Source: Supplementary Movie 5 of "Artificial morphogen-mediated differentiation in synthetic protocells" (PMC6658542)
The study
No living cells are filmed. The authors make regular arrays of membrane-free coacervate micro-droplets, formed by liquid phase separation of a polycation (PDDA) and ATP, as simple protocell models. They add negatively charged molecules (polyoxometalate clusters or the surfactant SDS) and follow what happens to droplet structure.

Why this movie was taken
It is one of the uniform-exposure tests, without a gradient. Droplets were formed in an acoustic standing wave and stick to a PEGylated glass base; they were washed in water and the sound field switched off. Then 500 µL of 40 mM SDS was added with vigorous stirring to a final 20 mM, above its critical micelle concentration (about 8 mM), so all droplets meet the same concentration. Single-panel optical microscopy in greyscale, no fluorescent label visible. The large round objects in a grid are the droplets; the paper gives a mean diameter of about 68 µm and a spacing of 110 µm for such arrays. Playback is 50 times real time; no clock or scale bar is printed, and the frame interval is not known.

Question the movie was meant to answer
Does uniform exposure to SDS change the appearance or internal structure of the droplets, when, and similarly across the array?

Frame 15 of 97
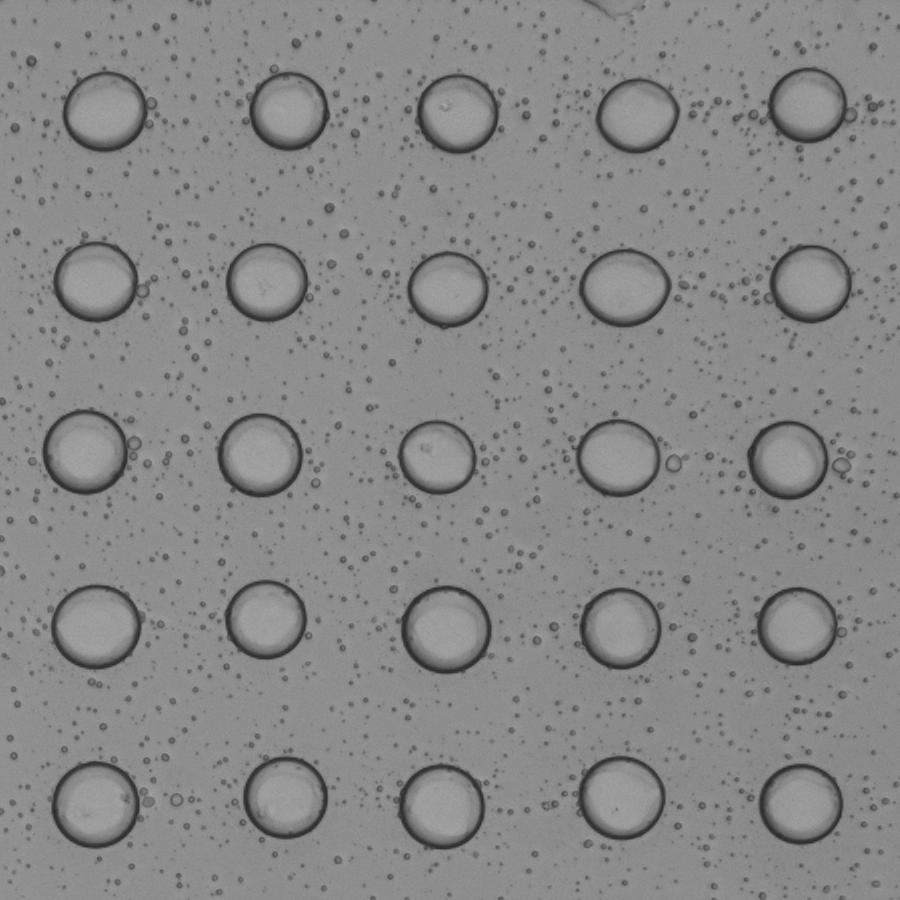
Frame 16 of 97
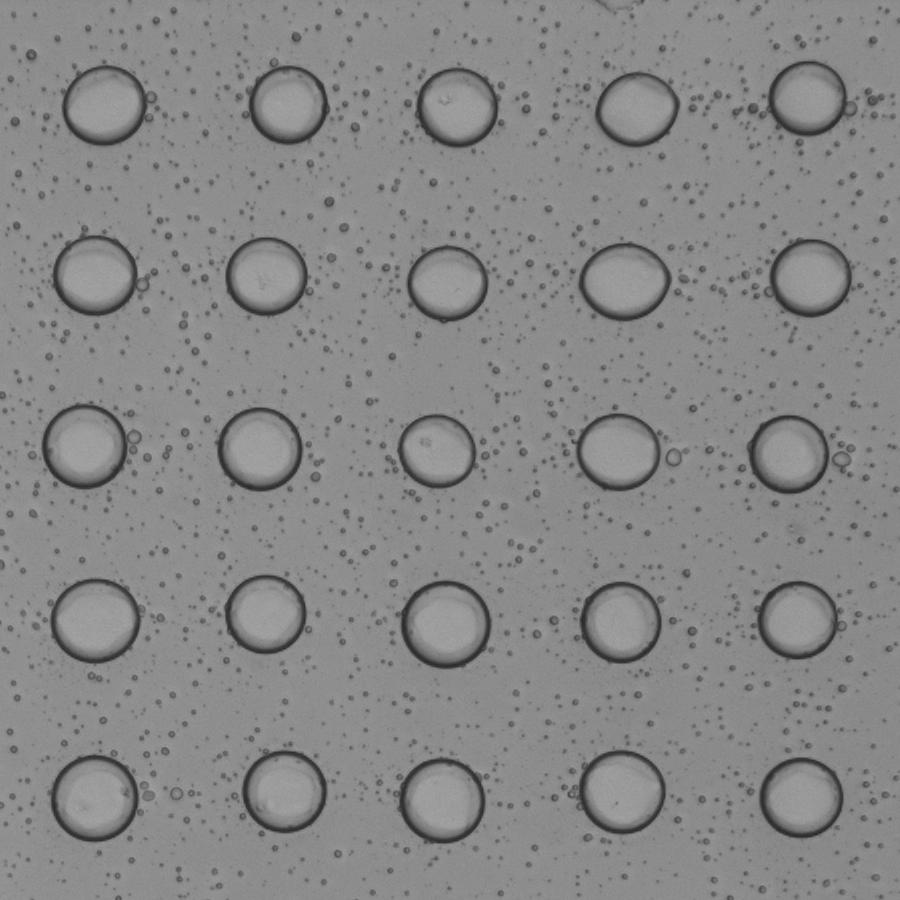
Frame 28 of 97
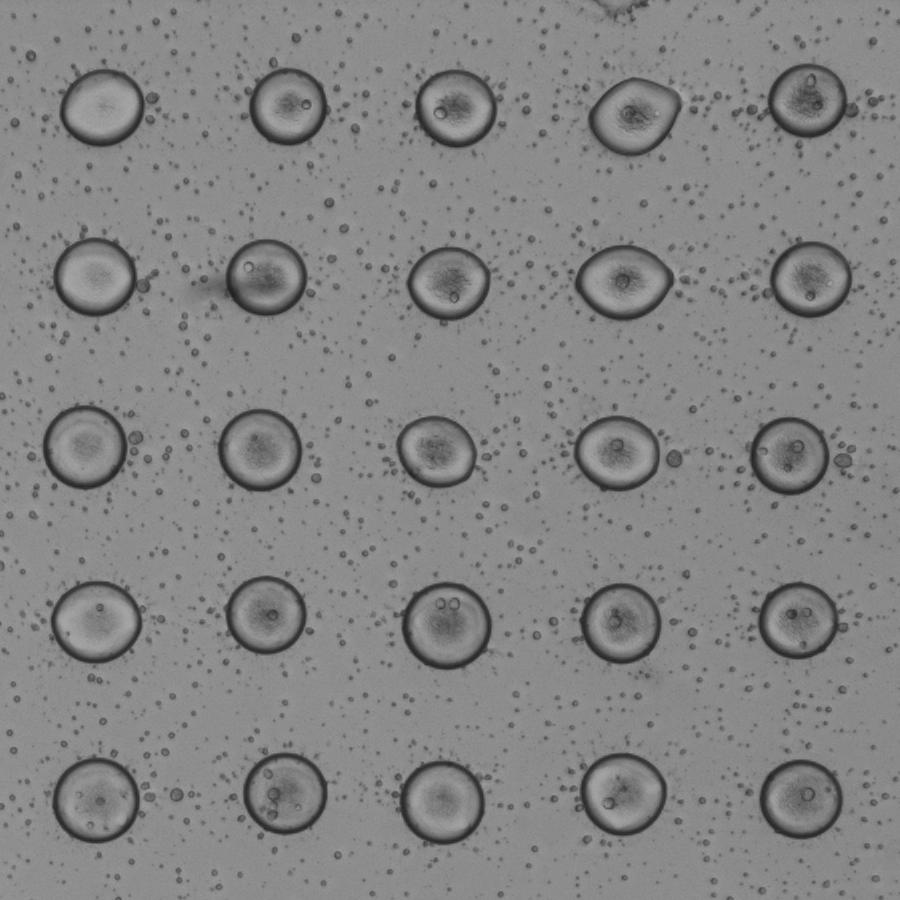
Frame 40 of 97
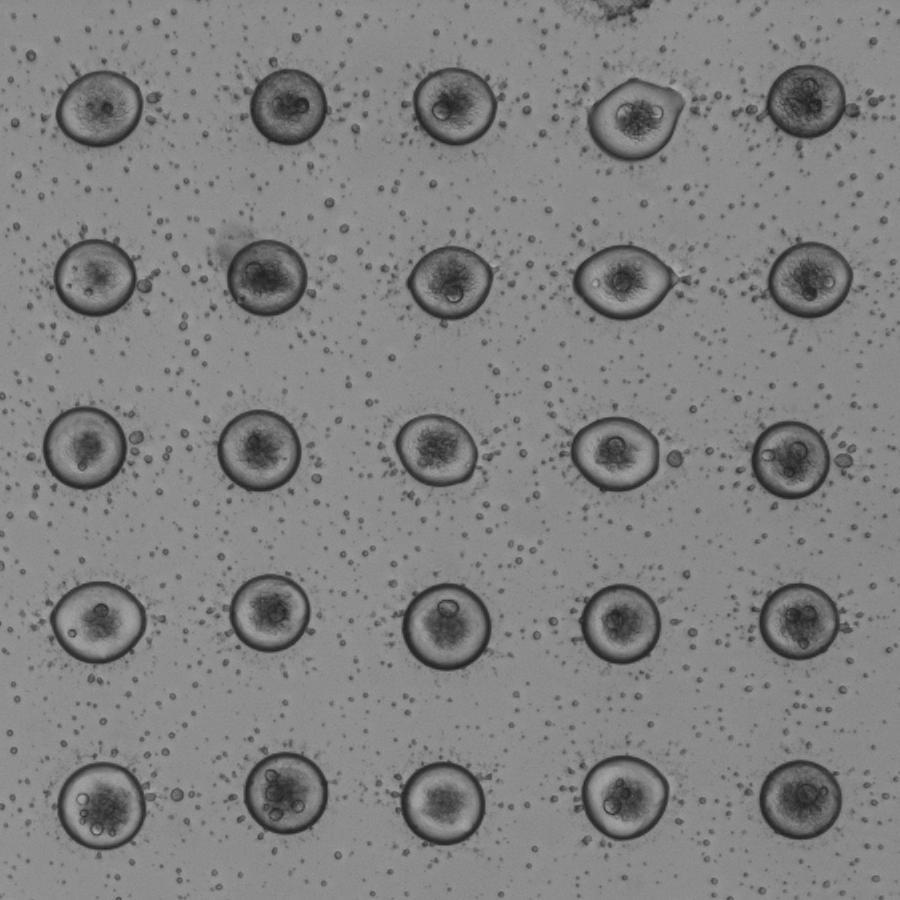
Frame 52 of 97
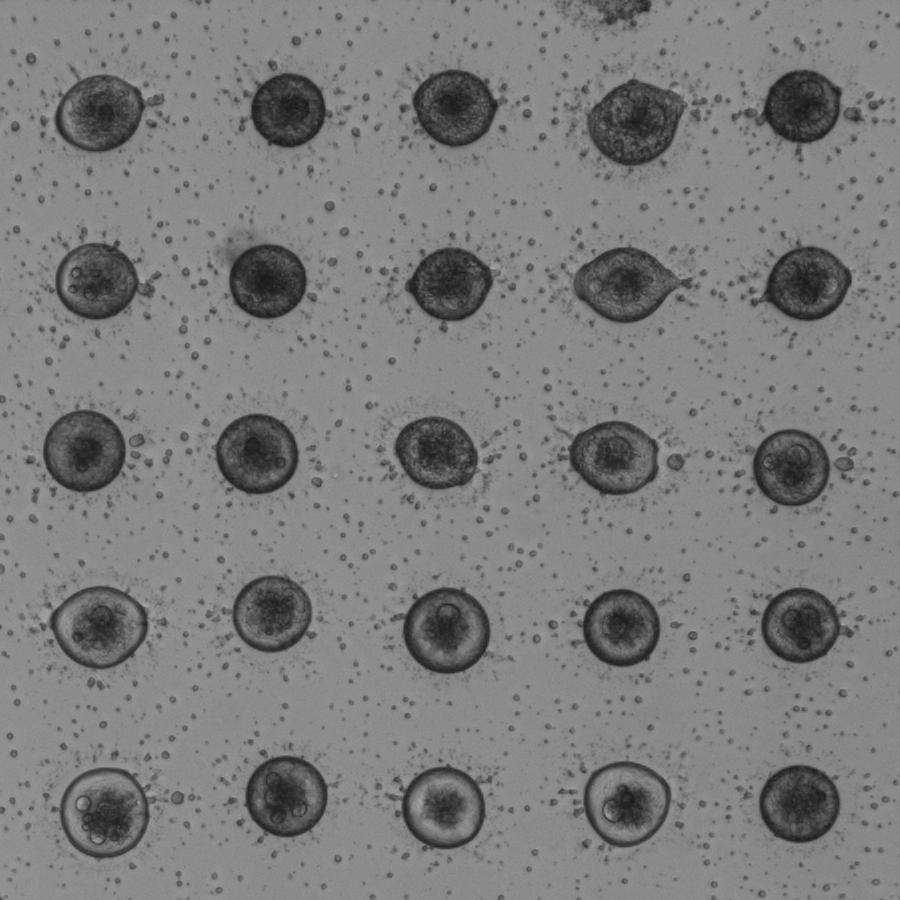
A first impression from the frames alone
New phase appears at the projected centre first, although SDS arrives from outside. Seen: a small discrete body or faint haze appears near the middle of each droplet (frames 22-28). It becomes a dark, branched mass while the annulus stays clear, and the rim turns grainy last (frames 47-58). Known: a reagent entering from the bath, with fast and irreversible binding, would normally convert the rim first and move inward. Inference: SDS may permeate before a slower, nucleated separation starts; internal flow may collect precipitate at the centre; denser complex may settle to the base; or the layer lies on the droplet's top or base and only projects to the centre. Several droplets start from one or a few bodies, which suggests few nucleation events. The notes describe the central mass but do not treat the inside-out order as a puzzle.

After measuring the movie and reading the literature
Detergent clouds protocell droplets in the middle first
When detergent was added around polymer–ATP droplets, all 25 droplets in view turned cloudy in the middle (as seen from above) about one to one and a half minutes before the ring around it, although the detergent comes from outside; the height of the cloud and its cause are untested.

SDS comes to these droplets from the bath, so the simplest expectation is a crust at the edge that grows inward. Seen from above, the reverse begins. In 25 of 25 droplets the middle darkens first, at median frame 24; the zone at 0.5-0.7 of the radius reaches the same level 11-19 frames later, depending on threshold, about one to one and a half minutes at an inferred 5 s per frame. The cloud is concentric and keeps a half-width of 0.42R while its optical density doubles, then spreads. It is an inner region growing more opaque, not a front creeping from a seed.

No z-stack or composition label exists for this stage, so height and cause are untested. A layer at the glass base or apex would look alike. Nor is the later order strict: 0.7-0.85R passes the low threshold before 0.5-0.7R, the rim is not last by half-time, and weak early darkening at 0.8R leaves room for a thin skin.

The first reader merged two things. Round growing bodies, likely water vacuoles, are often off-centre, about half outside 0.36R; a diffuse haze is the central part. "Few nucleation events" fits the bodies, not the haze.

Thickness or lensing alone is unlikely: a uniform sphere predicts an annulus/centre ratio near 0.8, a shell more than 1; 0.10 was measured. In the SDS gradient movie 494 of 499 darkening droplets are centre first, with 5 ties, but those droplets are small and their annulus lightened. The three POM movies do not show it, one of them judged by eye only.

The favoured account, at about 0.55, is that SDS enters first and the slowly equilibrating interior then separates into tiny domains. A review says small amphiphiles accumulate inside coacervates; other condensates nucleate dilute droplets inside, or lose their core, when diffusion cannot keep up. Later onset in larger droplets fits, but is confounded with position. Against it: haze width does not follow radius, haze shape does not follow droplet shape, and near the SDS source in the gradient movie the haze lies towards the source. Whether the haze is water or PDDA-SDS solid is unknown.

Fig. 1g displays the dark core, and the text calls the stage multi-compartmentalized; the passages read describe a shell and not the order. The finding is real, visible in print, not discussed in what was read, and of a known kind.

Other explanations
1. Layer on or near the glass base, or at the apex, central only in projection. For: droplets are attached hemispheres (Supp. Fig. 4); in Movie 7 the haze offset runs from -0.13R to +0.11R across the field while the pre-SDS bright centre moves only +0.06 to -0.02, as parallax of a layer at another height might (or a gradient effect). Against: no such field dependence in Movie 5 (rho 0.06, -0.08). Untested in z. 0.28.
2. Uniform cloudiness or whole-surface shell, made central by thickness or lensing. Against: ratio 0.10 versus 0.80 or >1 in 25/25; bodies in the annulus have contrast 0.143 versus 0.112 at the centre (23 and 45 bodies, above a detection threshold only); POM Movie 1 shows rim-first change. A faint skin in addition is not excluded. 0.06.
3. Precipitate swept inwards. Against: measured flow is outward, 0.08-0.11 px/frame, but the method is biased by a darkening, growing patch. 0.05.
4. Sedimentation. No falling grains were noticed; slow settling is assumed, viscosity unknown. 0.05.
5. Refocus or illumination artefact. Jumps are at other frames; background steady near onset. 0.01.

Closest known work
Nearest: PMC9908939 (opened in passages): condensates whose composition changes faster than diffusion allows nucleate dilute droplets inside. Same: interior separation after an outside change. Differs: poly-rA/PEG, cooling; no surfactant or cloudy core in the passages read.
PMC10582082 (opened in passages): complex-coacervate droplets lose their core first and become shells. Same: centre first, ends as shell around a dilute core. Differs: internal chemical deactivation; larger droplets sooner, whereas here later.
PMC10275875 (opened in passages): enzymes penetrate DNA droplets and drive internal vacuoles; different chemistry.
PMC9910039 (opened in passages): review; molecular amphiphiles tend to accumulate in the coacervate interior, and SDS causes droplet-to-vesicle change. Fits SDS permeating first.
PMC6941959: title and abstract opening only, related POM vesicles.
Left as new: a measured centre-first order for SDS on PDDA/ATP (25/25), and its contrast with POM.

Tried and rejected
Uniform-sphere and shell path-length profiles (rejected). Inward flow (not seen; biased method). Haze shape following droplet shape (no correlation) and haze width scaling with R (no correlation): both would have helped the diffusive reading and did not. Field-position parallax in Movie 5 (none). Haze offset in Movie 7 as a test of 'farthest from SDS': changes sign across the field, so fails as support. Strict rim-last order: not robust to the measure. Search for PDDA/ATP/SDS vacuolization: nothing closer.

